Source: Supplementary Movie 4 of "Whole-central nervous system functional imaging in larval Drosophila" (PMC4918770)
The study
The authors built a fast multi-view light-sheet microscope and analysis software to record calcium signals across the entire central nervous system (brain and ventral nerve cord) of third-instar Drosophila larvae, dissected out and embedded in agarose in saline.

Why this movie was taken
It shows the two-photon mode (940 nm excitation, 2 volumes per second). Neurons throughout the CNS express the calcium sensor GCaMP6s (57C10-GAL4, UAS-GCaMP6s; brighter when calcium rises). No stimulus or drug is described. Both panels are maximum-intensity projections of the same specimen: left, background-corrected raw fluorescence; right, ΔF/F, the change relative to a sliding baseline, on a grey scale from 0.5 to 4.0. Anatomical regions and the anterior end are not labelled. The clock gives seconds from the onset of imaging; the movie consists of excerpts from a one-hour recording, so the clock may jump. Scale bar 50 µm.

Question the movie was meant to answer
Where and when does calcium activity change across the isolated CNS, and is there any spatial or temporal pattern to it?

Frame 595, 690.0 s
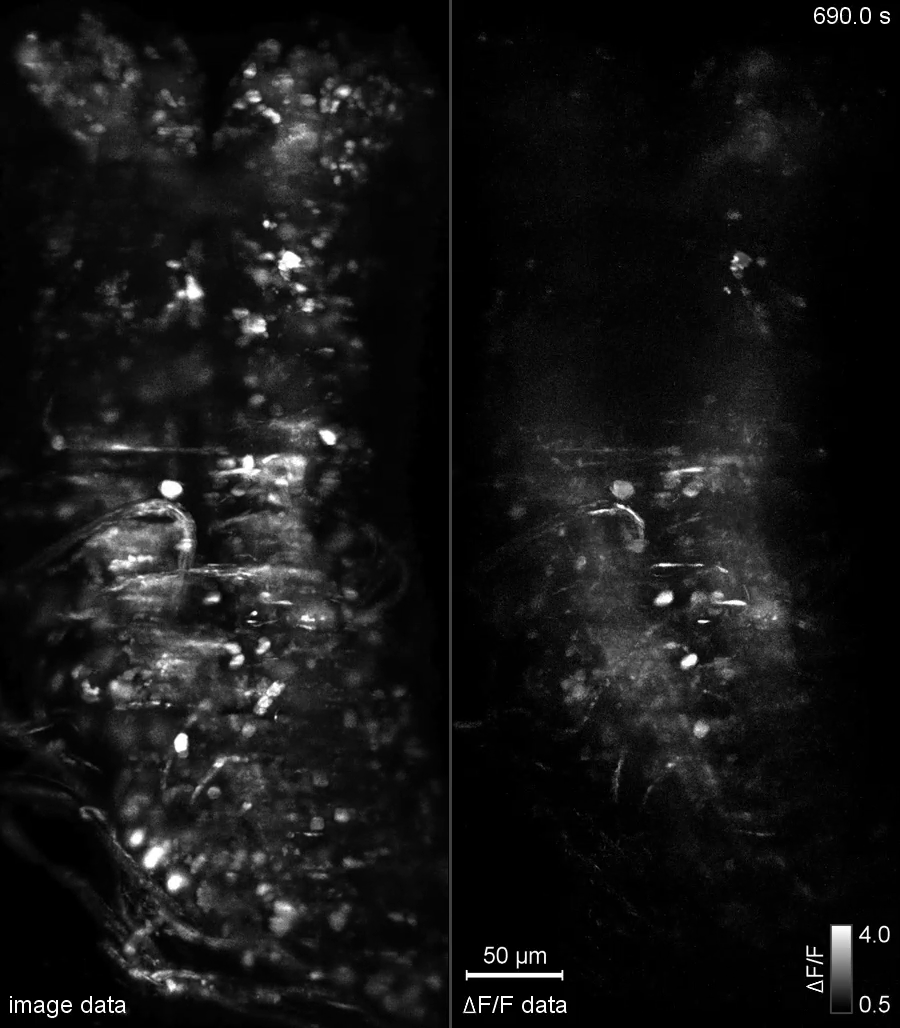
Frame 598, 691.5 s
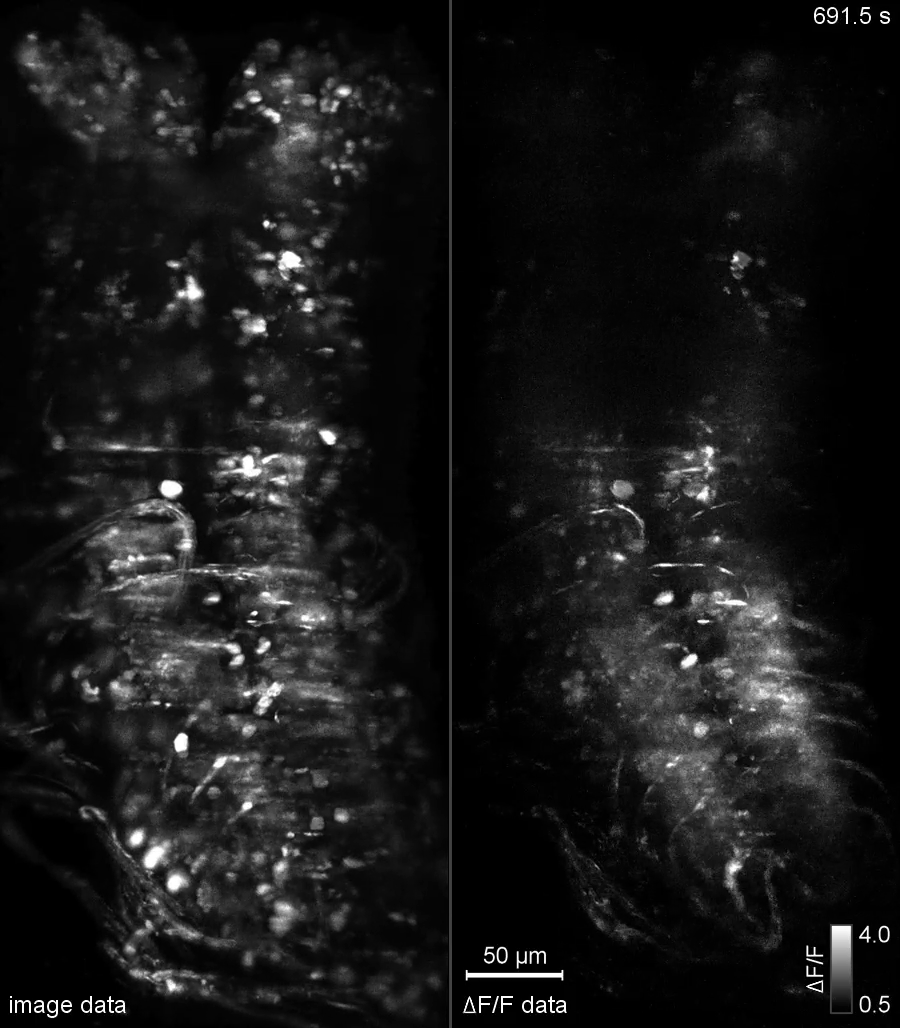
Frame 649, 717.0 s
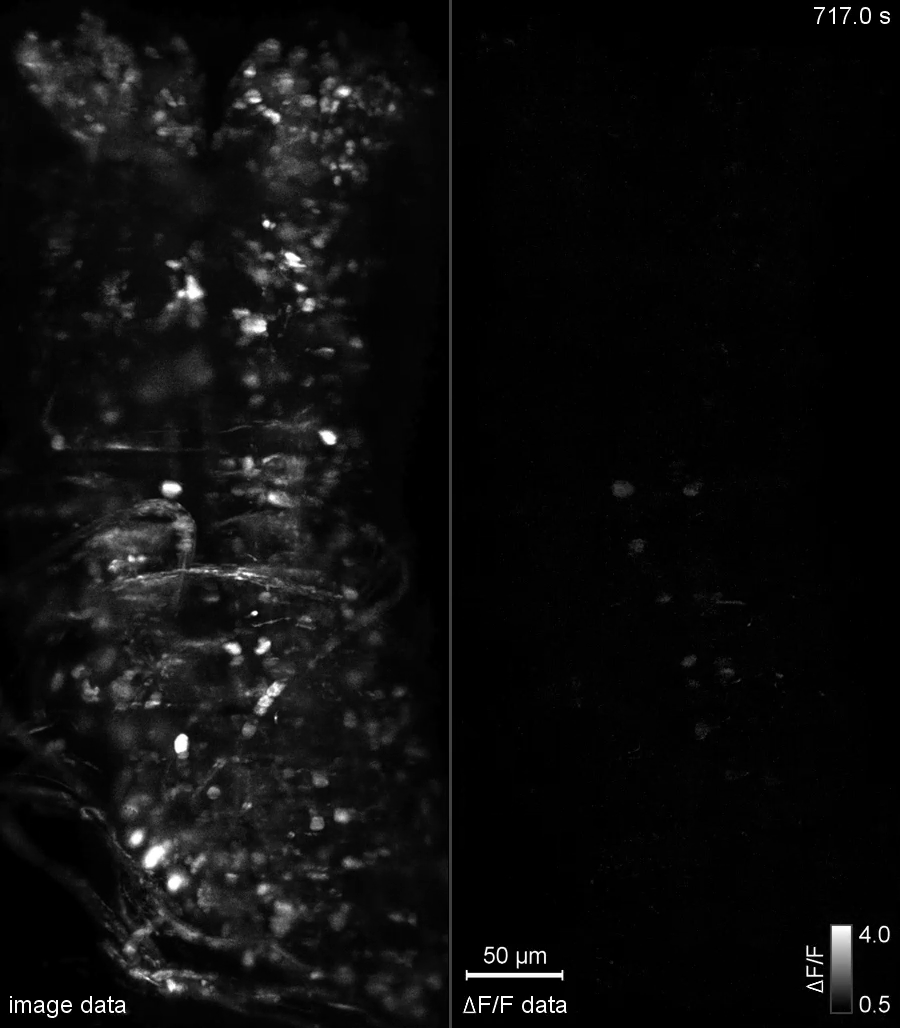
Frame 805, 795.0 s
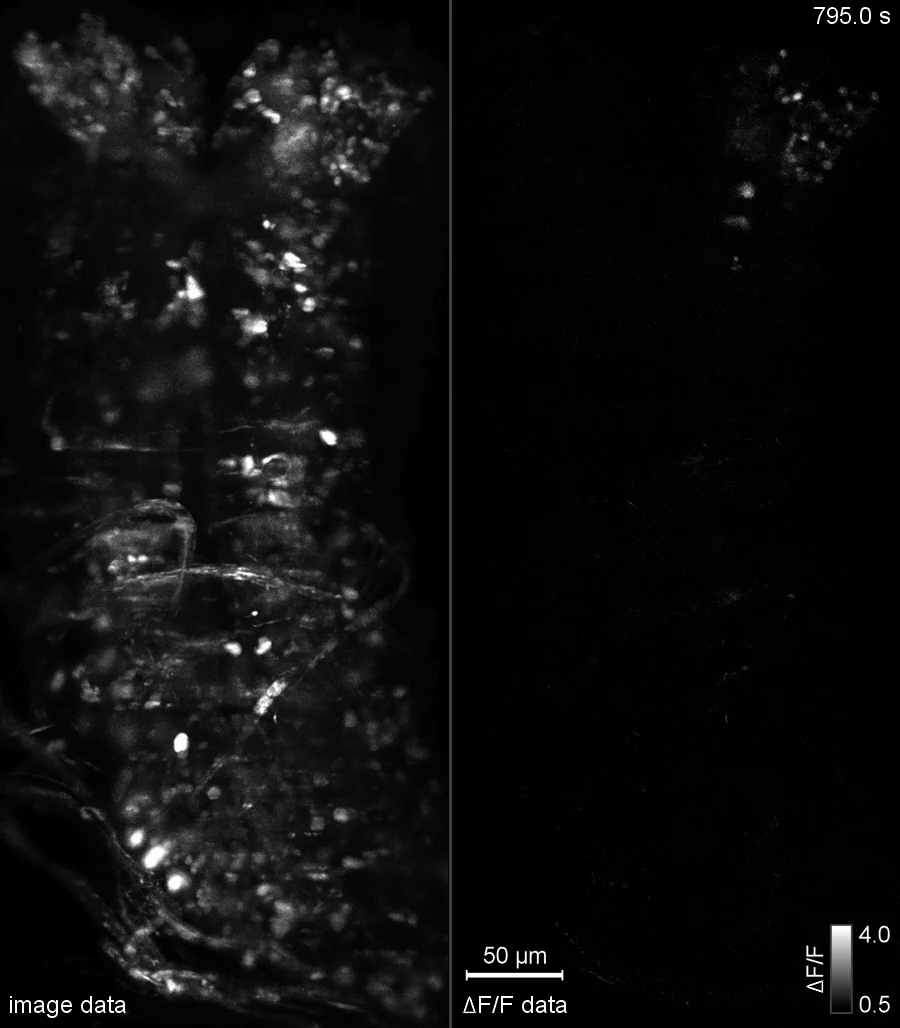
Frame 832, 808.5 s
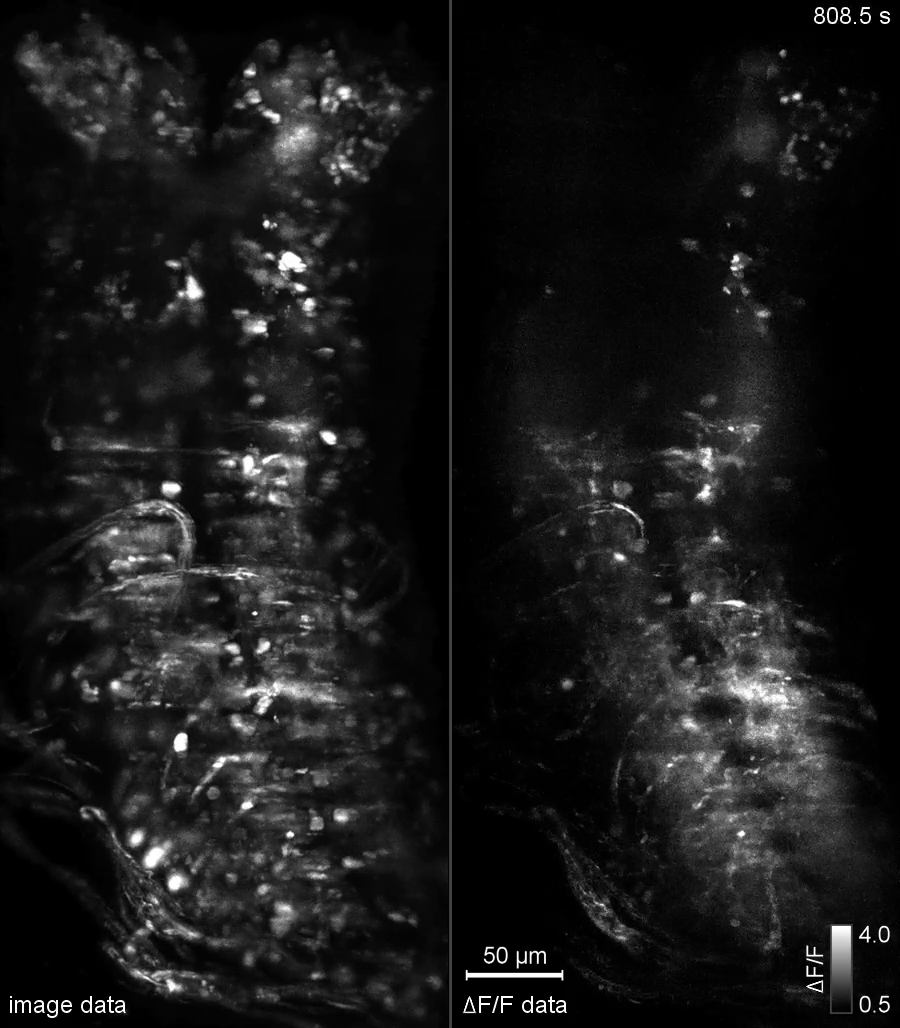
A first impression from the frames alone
Bouts recur roughly once a minute whatever motor pattern they contain. Seen: from about 673.5 to 1014 s, clock and frame number advance together, so this stretch appears essentially continuous. Onsets in the notes fall near 678, 741, 798, 864 and 948-952 s, giving intervals of about 57-88 s. Earlier gaps within single excerpts are compatible: by 197.5 s to about 257 s, although the excerpt cuts the first onset. The bouts contain different outputs: a backward wave, a tip pulse, a forward wave, a pulse followed by a backward wave, and two backward waves. Inference: a slow process that sets when the CNS becomes active may be separate from the circuits that choose direction. Candidates are network fatigue and recovery, pump-driven after-hyperpolarization or neuromodulation. My summary said excerpts prevent measuring a rhythm, which was too strong for this stretch.

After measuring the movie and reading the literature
Fly larva nerve cord wakes about every minute
In five consecutive bursts an isolated fly larva nervous system went from quiet to active every 57 to 89 seconds although the bursts contained different movement patterns, but nine intervals in two specimens are too few to show a clock or independence from the pattern.

The test that matters, many onset intervals per bout type over the full hour, cannot be run on these movies. The small version that can be run has no power. So the pattern is confirmed, but its proposed meaning is not settled.

What is seen: the isolated larval nervous system sits quiet, then thorax, abdominal cord and lobes brighten together for 20-40 s, then quiet returns. The clock is continuous from 670.5 to 1014 s. Five of five bouts there start 57-88.5 s apart (four intervals, mean 69 s, CV 0.19), stable over thresholds and present in raw fluorescence. One earlier excerpt adds 61.5 s. The bouts hold a backward wave, a posterior pulse, a forward wave, a tip pulse with a backward wave, and two backward waves.

A second, one-photon specimen gives four intervals of 74-106 s, significantly slower (p=0.03). Its bouts last 55-90 s, and their spacing depends on bout definition: detrended raw data agree, but undetrended raw data merge bouts and high thresholds split them.

What speaks against a clock: once each bout's own duration and a 20-30 s recovery count as dead time, random triggering explains the first specimen (P 0.3-0.8). The second specimen needs no recovery at all (P 0.07-0.23), and one quiet gap is only 11 s. The duration of a bout correlates positively with the following onset interval at every setting in a check, though mostly without significance and partly by construction.

What speaks against independence from content: nothing significant, but no test could be. Three intervals after backward-containing bouts against two others gives p=0.8, where the smallest attainable value is 0.2. In the second specimen the only interval after a forward bout is the shortest.

Selection also matters. The authors detected 26 backward waves in this specimen, while about nine displayed minutes after 120 s already contain about ten, so the displayed pace probably exceeds that of the rest of the hour (inference).

I favour a recovery period with noisy triggering (55%) over chance or excerpt choice (30%) and a separate slow rhythm (15%). Pump after-hyperpolarization has a suitable time scale in larval motor-neuron models, but no mechanism is tested here.

The source Methods already report alternation of quiet with bouts of either direction; the figures give mean wave frequencies but no bout intervals. The nearest opened paper, Pulver 2015, reports such bouts and the inactive fraction. What is left as new is nine interval values in two specimens.

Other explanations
1. Chance or choice of excerpt (30%). For: clips are described as representative sequences; only 26 backward waves were detected in this specimen, yet excerpts after 120 s already hold about 10 in about 9 min, so the shown rate probably exceeds the rest of the hour (rough inference; ignores missed detections). Against: the main stretch is continuous for 344 s and its spacing is tight.
2. Memoryless onset immediately after each bout. Against: Movie 4 interval CV P=0.03 and gap CV P=0.007. For: Movie 2 P=0.23 and 0.07. Disfavoured in one specimen, allowed in the other.
3. Interval set by preceding bout length or type. For: duration-interval rho is positive at every setting in a check, and Movie 2's shortest interval follows its only forward bout preceding a measured interval. Against: the interval mathematically includes the bout, and duration-gap shows nothing. Not excluded.
4. Separate slow pacemaker or modulatory rhythm, indifferent to program (15%). Compatible, no specific evidence; the autocorrelation peaks at 63 s (0.26) and 219 s (0.33) have no clean harmonics.
5. Artefact (splice, baseline, drift, laser). Continuous clock, no repeats, raw agreement and a second microscope mode argue against; under 3%.

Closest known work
Nearest: PMC4637366 (Pulver 2015; passages opened). Same: isolated larval CNS, repetitive bouts with irregular wave number, CNS inactive 27±15% of the time; within-bout periods of 8.1 s (forward) and 5.8 s (backward). Different: no bout-to-bout interval in passages read.
PMC12088524 (PLoS Biol 2025; passages opened): 30 min recordings of 15 preparations, same-program intervals, transition matrices, and posterior bursts resetting the forward-wave rhythm. It stresses variability, and its resetting speaks against independent rhythm and pattern at the within-bout scale.
PMC10239822 (passages opened): larval motor-neuron model; pump after-hyperpolarization and oscillation cycles of tens of seconds; no network bouts in passages read.
PMC9018013 (passages opened): muscarinic rhythm modules; no bout spacing in passages read.
PMC8855656, PMC4635428, PMC9616794 (abstracts only): episodic rhythms and pump-dependent inter-episode memory elsewhere. PMC2839136 was unavailable.
Left as new: only the spacing numbers, 9 intervals in 2 specimens.

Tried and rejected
Spliced or repeated frames in the main stretch: none. Baseline artefact: raw agrees. Clean periodicity by autocorrelation: not found. Content dependence: run, no power. Duration dependence: rho with interval always positive, mostly non-significant and threshold-dependent. My first statistics used a fixed dead time; repeated with each bout's own duration. My Movie 2 time map was wrong near two joins; corrected, intervals changed by 1 s or less at the 20% threshold. Automatic direction calls are ambiguous for closely spaced waves, so kymographs were used too.

